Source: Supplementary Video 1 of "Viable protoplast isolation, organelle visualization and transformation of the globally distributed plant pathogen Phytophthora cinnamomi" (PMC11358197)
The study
The authors work out how to prepare protoplasts (cells without a wall) from the oomycete plant pathogen Phytophthora cinnamomi, examine them with organelle dyes and flow cytometry, and use them for transformation. Starting material is hyphae or germinated cysts, plasmolysed in 0.8 M mannitol and then placed in cellulase plus lysing enzymes (5 mg/mL each in the standard protocol).

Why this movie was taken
To watch coenocytic hyphae (few cross-walls, shared cytoplasm) while the enzymes act on the cell wall. It is one greyscale transmitted-light view; no fluorescent marker is mentioned. Two white boxes, labelled "a (first)" and "b", are regions marked by the authors. There are 61 frames over 599 s, so about 10 s apart. Scale bar 20 µm. Not stated for this movie: the strain (the study used wild-type isolate Du109), the culture age, the exact optics, and how long the enzymes had acted before the first frame.

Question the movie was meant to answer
What happens to the hyphae and their cytoplasm during enzyme digestion, in the boxed regions and elsewhere?

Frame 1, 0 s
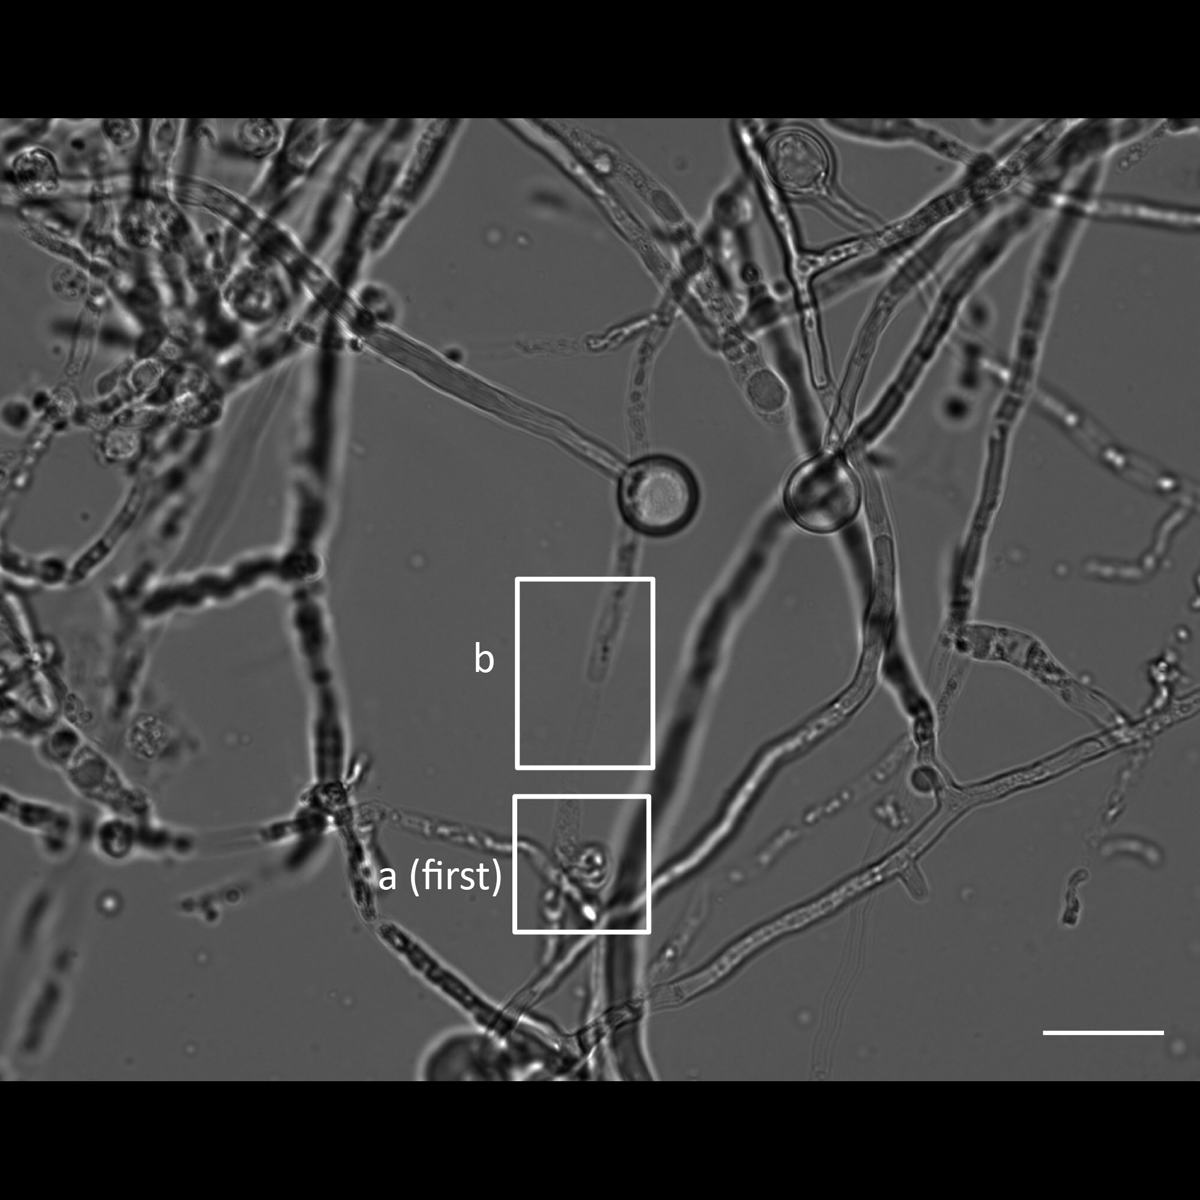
The hyphae of this oomycete are long, branching tubes of shared cytoplasm with few cross-walls. Their walls, known from other work to be mainly β-glucans plus cellulose, normally hold the cell against turgor, so cytoplasm fills the tube and moves along it. Mannitol at 0.8 M draws water out and pulls the plasma membrane off the wall; cellulase and lysing enzymes then weaken the wall. The experiment asks whether the freed cytoplasm rounds up, splits into separate membrane-bound units, escapes through gaps in the wall, or bursts.

Plasmolysis appears well advanced. Many hyphae hold granular cytoplasm in beads and short segments with clear gaps between them, and some tubes look almost empty, leaving only faint paired wall outlines, as beside the dense tangle. In box b a cytoplasmic column ends in a rounded tip inside a faint tube that continues beyond it, as expected if the protoplast has retracted. Other hyphae still look continuously filled, so the response is uneven.

Round bodies sit in the tangle, beside the hyphae in box a, and at or over hyphae elsewhere, the largest about 13 µm across. Some may be released protoplasts, but hyphal swellings, chlamydospores or cysts could look alike. One frame cannot show whether any has just emerged.

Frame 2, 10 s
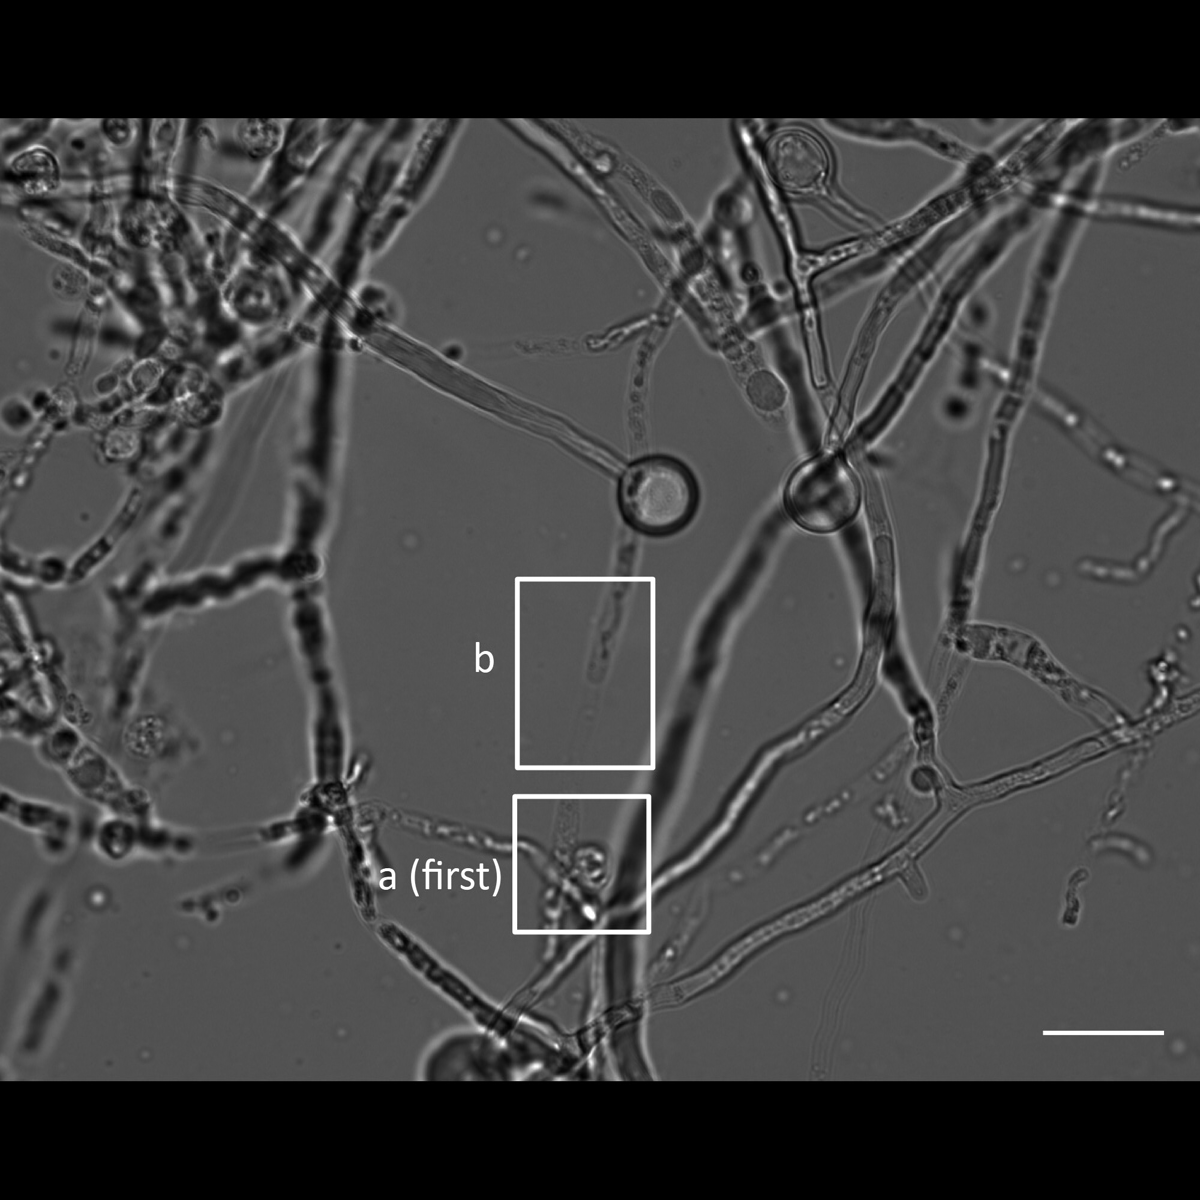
Over these 10 s the hyphae hold almost the same state: no round body visibly leaves a tube, none bursts, and the retracted cytoplasmic column in box b keeps its rounded end in about the same place. Plasmolysis therefore seems close to a standstill on this timescale, with the membrane held near osmotic balance in mannitol while the enzymes thin the wall, probably without an immediate change in shape.

The clearest difference is at the lower edge of the tangle, where a curved, beaded hypha now ends more distinctly instead of blending into its neighbours. Its cytoplasm may have pulled back slightly, or the softened hypha may have shifted or come into focus; one interval cannot separate these. The round bodies among the tangled hyphae keep their size and outline, so they were there before filming and their origin stays open. Small loose pieces shift slightly, consistent with drift in the medium.

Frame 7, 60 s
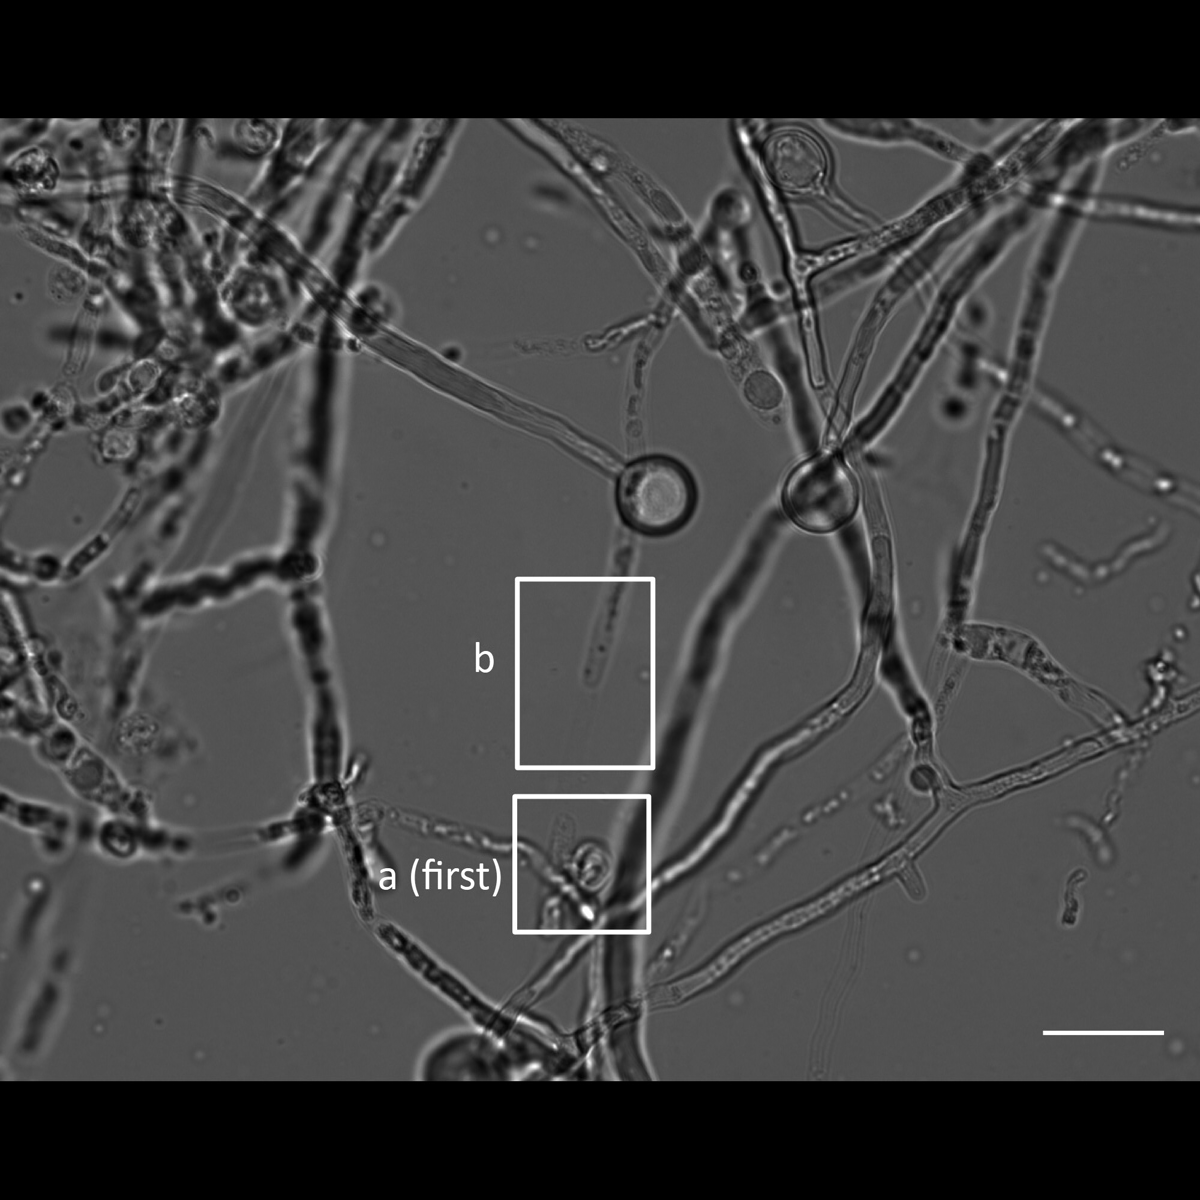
In box a, cytoplasm is being drawn from two sides into the coiled round body, so a protoplast is already forming here. The arm above the body, a granular strand that filled the tube to just beyond the box at 10 s, has shortened by about 4 µm; what stands there at 60 s is its retreating, blunt end. The arm below, which ran out past the box, has shortened by about 5 µm in the same time, while the body has swollen and its contents churn. The upper arm lies in line with the faint tube that continues from box b, so both boxes probably hold parts of one hypha. The body sits to one side of that line, where the arms meet. That suggests an exit through the side wall, though no gap is resolved.

In box b the column is not still: its rounded tip has crept about 0.8 µm into the empty tube ahead. Slight re-expansion of the plasmolysed protoplast, or a push from cytoplasm behind, could each do this.

Near the right-hand hyphae, a bent, beaded segment swings away from its neighbour, so it is loose or only weakly tethered. Its movement is probably passive. The large round bodies keep their size, with no bursting.

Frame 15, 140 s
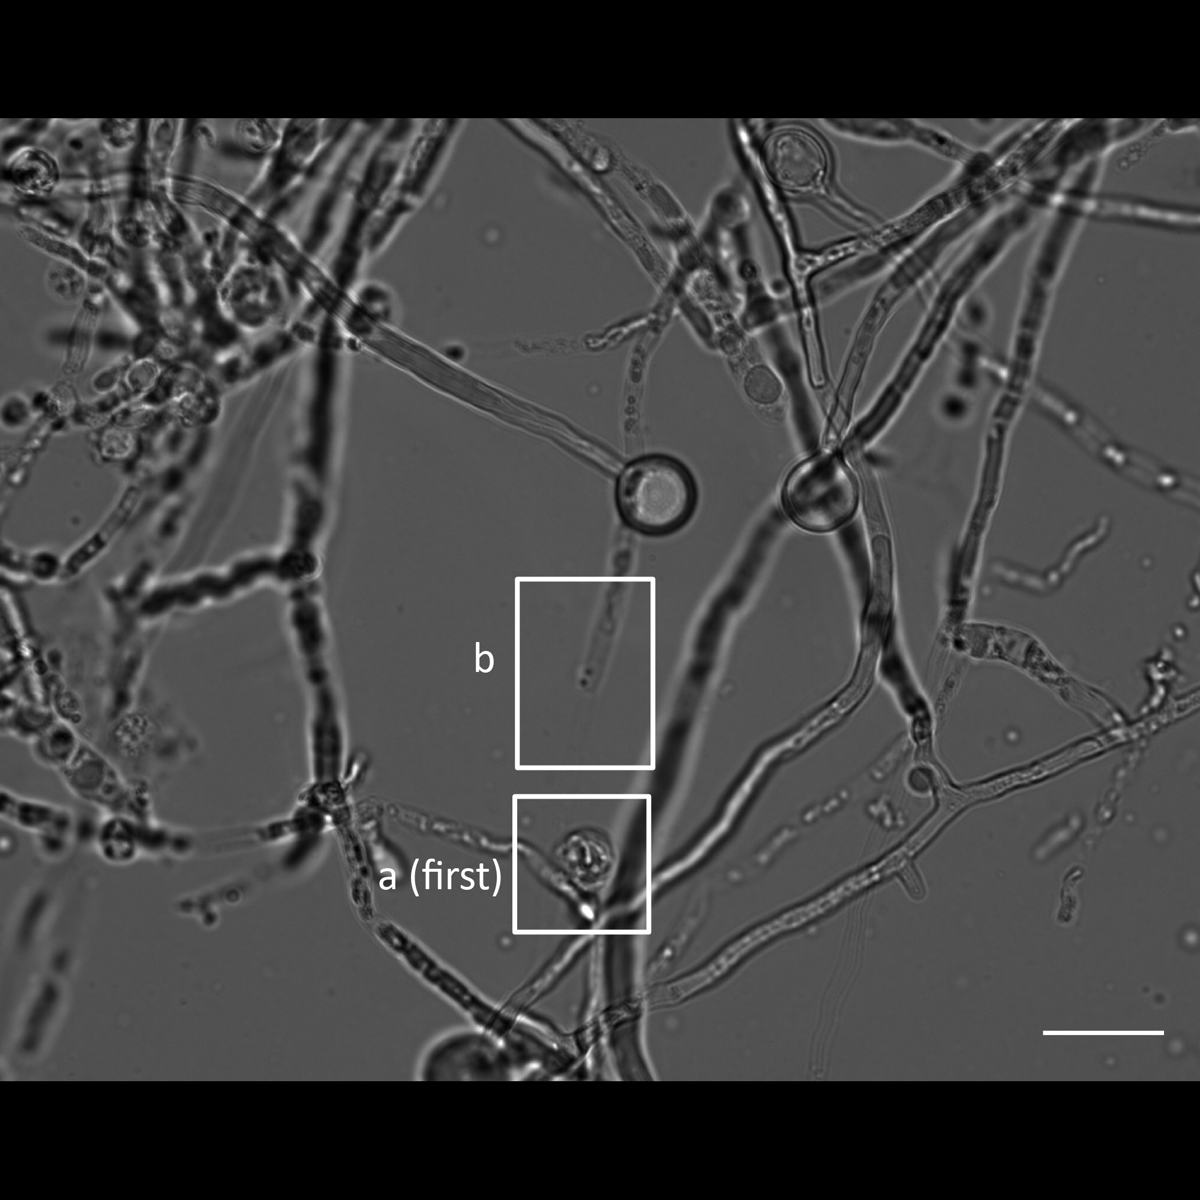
The cytoplasm in box a has finished rounding up into a single body. The upper arm was absorbed by about 110 s and the lower arm by about 120-130 s, while the coiled body grew; by 140 s one granular sphere about 9 µm across remains beside the hypha. Both arms kept shortening until they vanished, so the protoplast drew itself together from both directions: without wall support, membrane and cortical tension favour a sphere. Since the sphere lies beside the junction of the arms, the cytoplasm probably left through a weakened side wall, although the exit point is not resolved.

In box b the column keeps creeping at a slow, fairly steady pace: its tip has gained another 0.8 µm or so, about 1.8 µm since the start. Its granules have shifted too, with several now near the tip, so the contents are still mobile. Water may be entering again: published Phytophthora protocols plasmolyse in 0.8 M mannitol but digest in 0.4 M (PMC8287854, PMC11952662). Whether that holds for this medium is not stated. The wall still confines the column. Elsewhere the large spheres stay intact, and the loose segment merely drifts.

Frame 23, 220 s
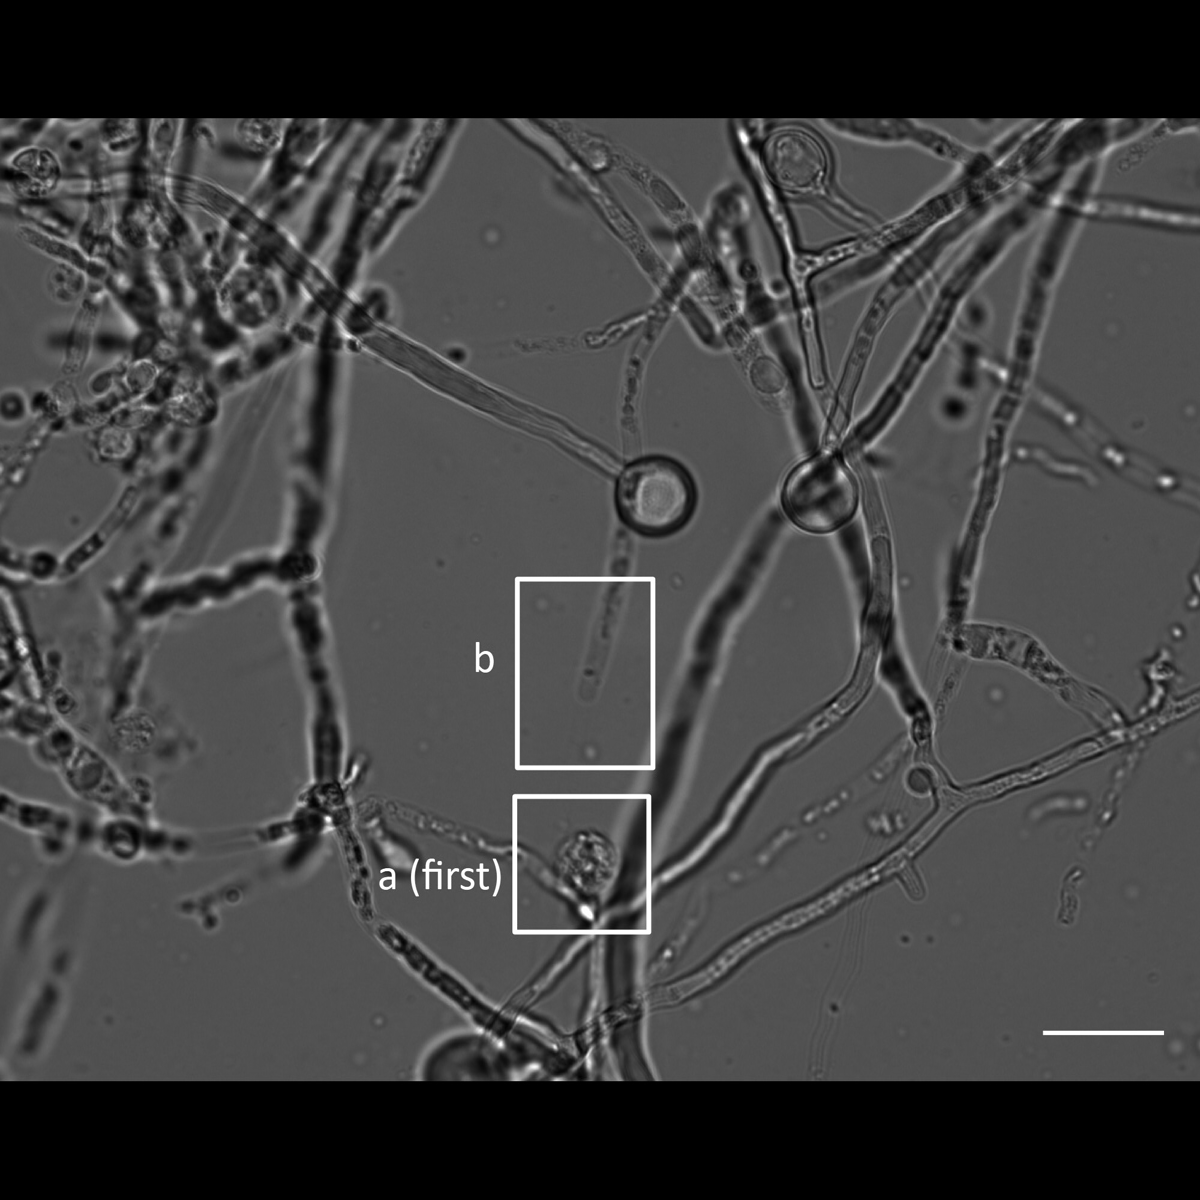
The column in box b keeps creeping into the empty tube ahead of it. Its tip gains about 1.5 µm over these 80 s, a little faster than before, and is now capped by a smooth, nearly granule-free dome, clear from about 190 s. Farther back in the same hypha, above the large dark-rimmed sphere, dark inclusions also slide toward box b, at roughly 2 µm per minute. Cytoplasm is therefore probably flowing forward along the whole hypha and feeding the column, behind an intact membrane. Mild water uptake or pressure from behind could drive this; the movie measures neither. No exit is visible.

In box a the sphere stays beside the hypha at about 9-10 µm, while its coarse clumps and clear patches give way to more evenly spread granules. Its contents are still rearranging after rounding, without clear swelling.

To the right of this hypha, the round body near the end of a granular hypha pales while that end shifts slightly back, so a change of tilt or focus may explain the paling. Nothing bursts.

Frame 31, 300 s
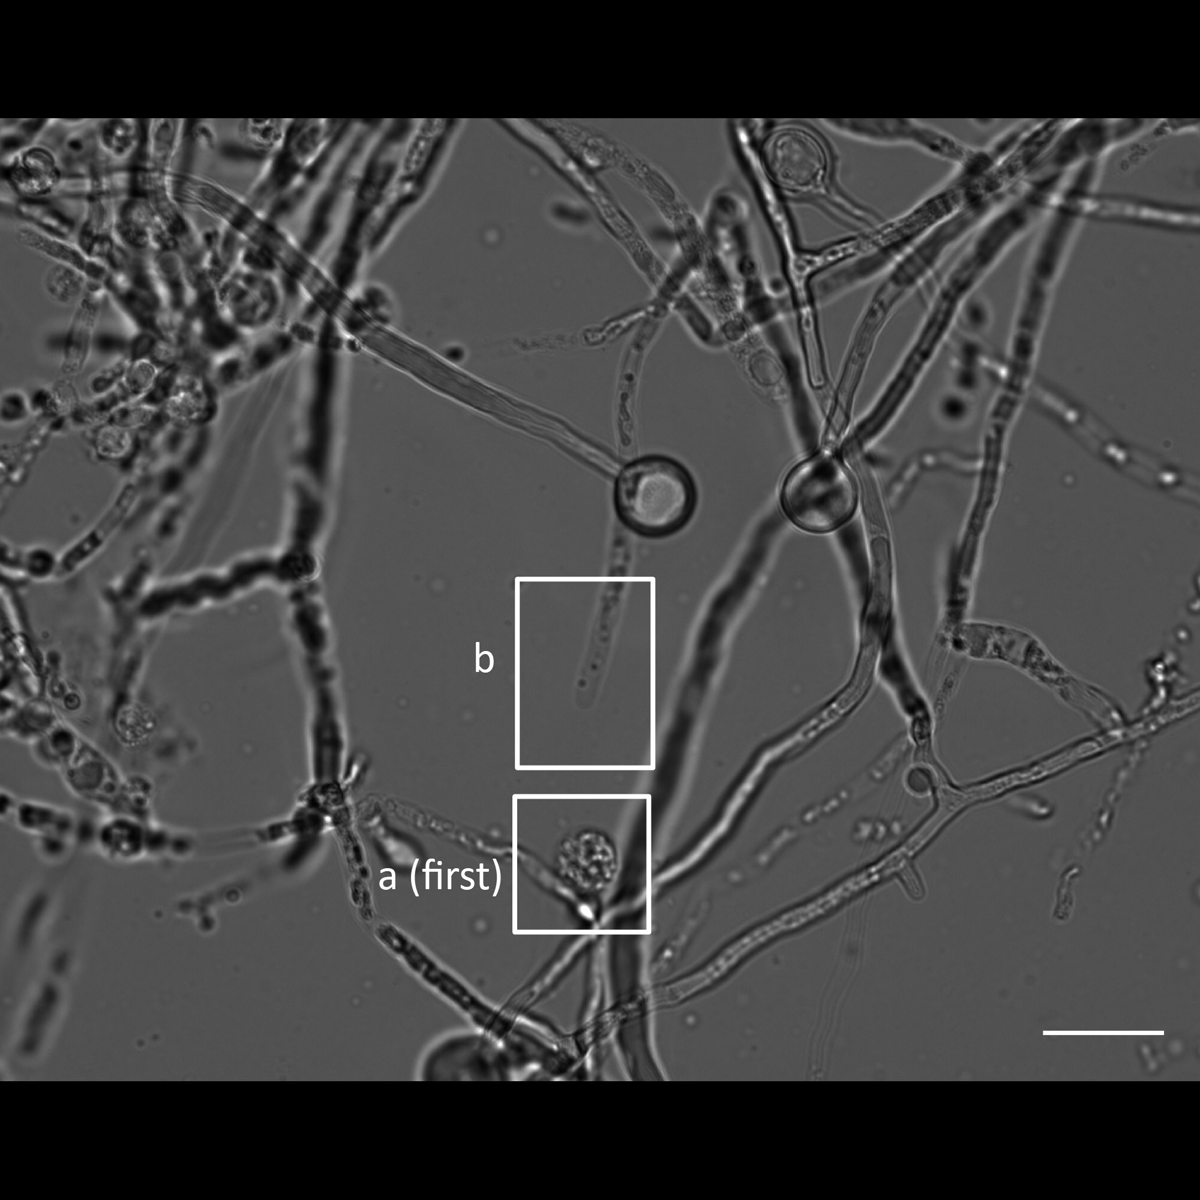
The column in box b keeps creeping down its tube, its tip gaining about 1 µm over these 80 s, with no burst or exit. One conspicuous dark granule lies behind the clear cap by 260-270 s and two separate ones by 300 s, so the cytoplasm is still fluid behind an intact membrane.

In the same hypha, above the large dark-rimmed sphere, inclusions keep sliding toward box b, and an elongated dark one now lies just short of the sphere. Its rounded end could be mistaken for the end of the column, but the column's outline continues past it and the steady movement runs the length of the tube. The cytoplasm therefore still looks continuous, although the sphere hides part of it.

At the lower left, where a hypha ends beside a granular round body, a small dark-rimmed sphere about 2.5 µm across has formed at the hyphal end since about 240 s. It may be a first bleb of cytoplasm at a weak spot in the wall.

The protoplast in box a stays round at about 10 µm while its granules or vesicles keep rearranging. The lack of further growth argues against continued swelling and suggests near osmotic balance. Loose hyphal pieces at the right swing or drift passively.

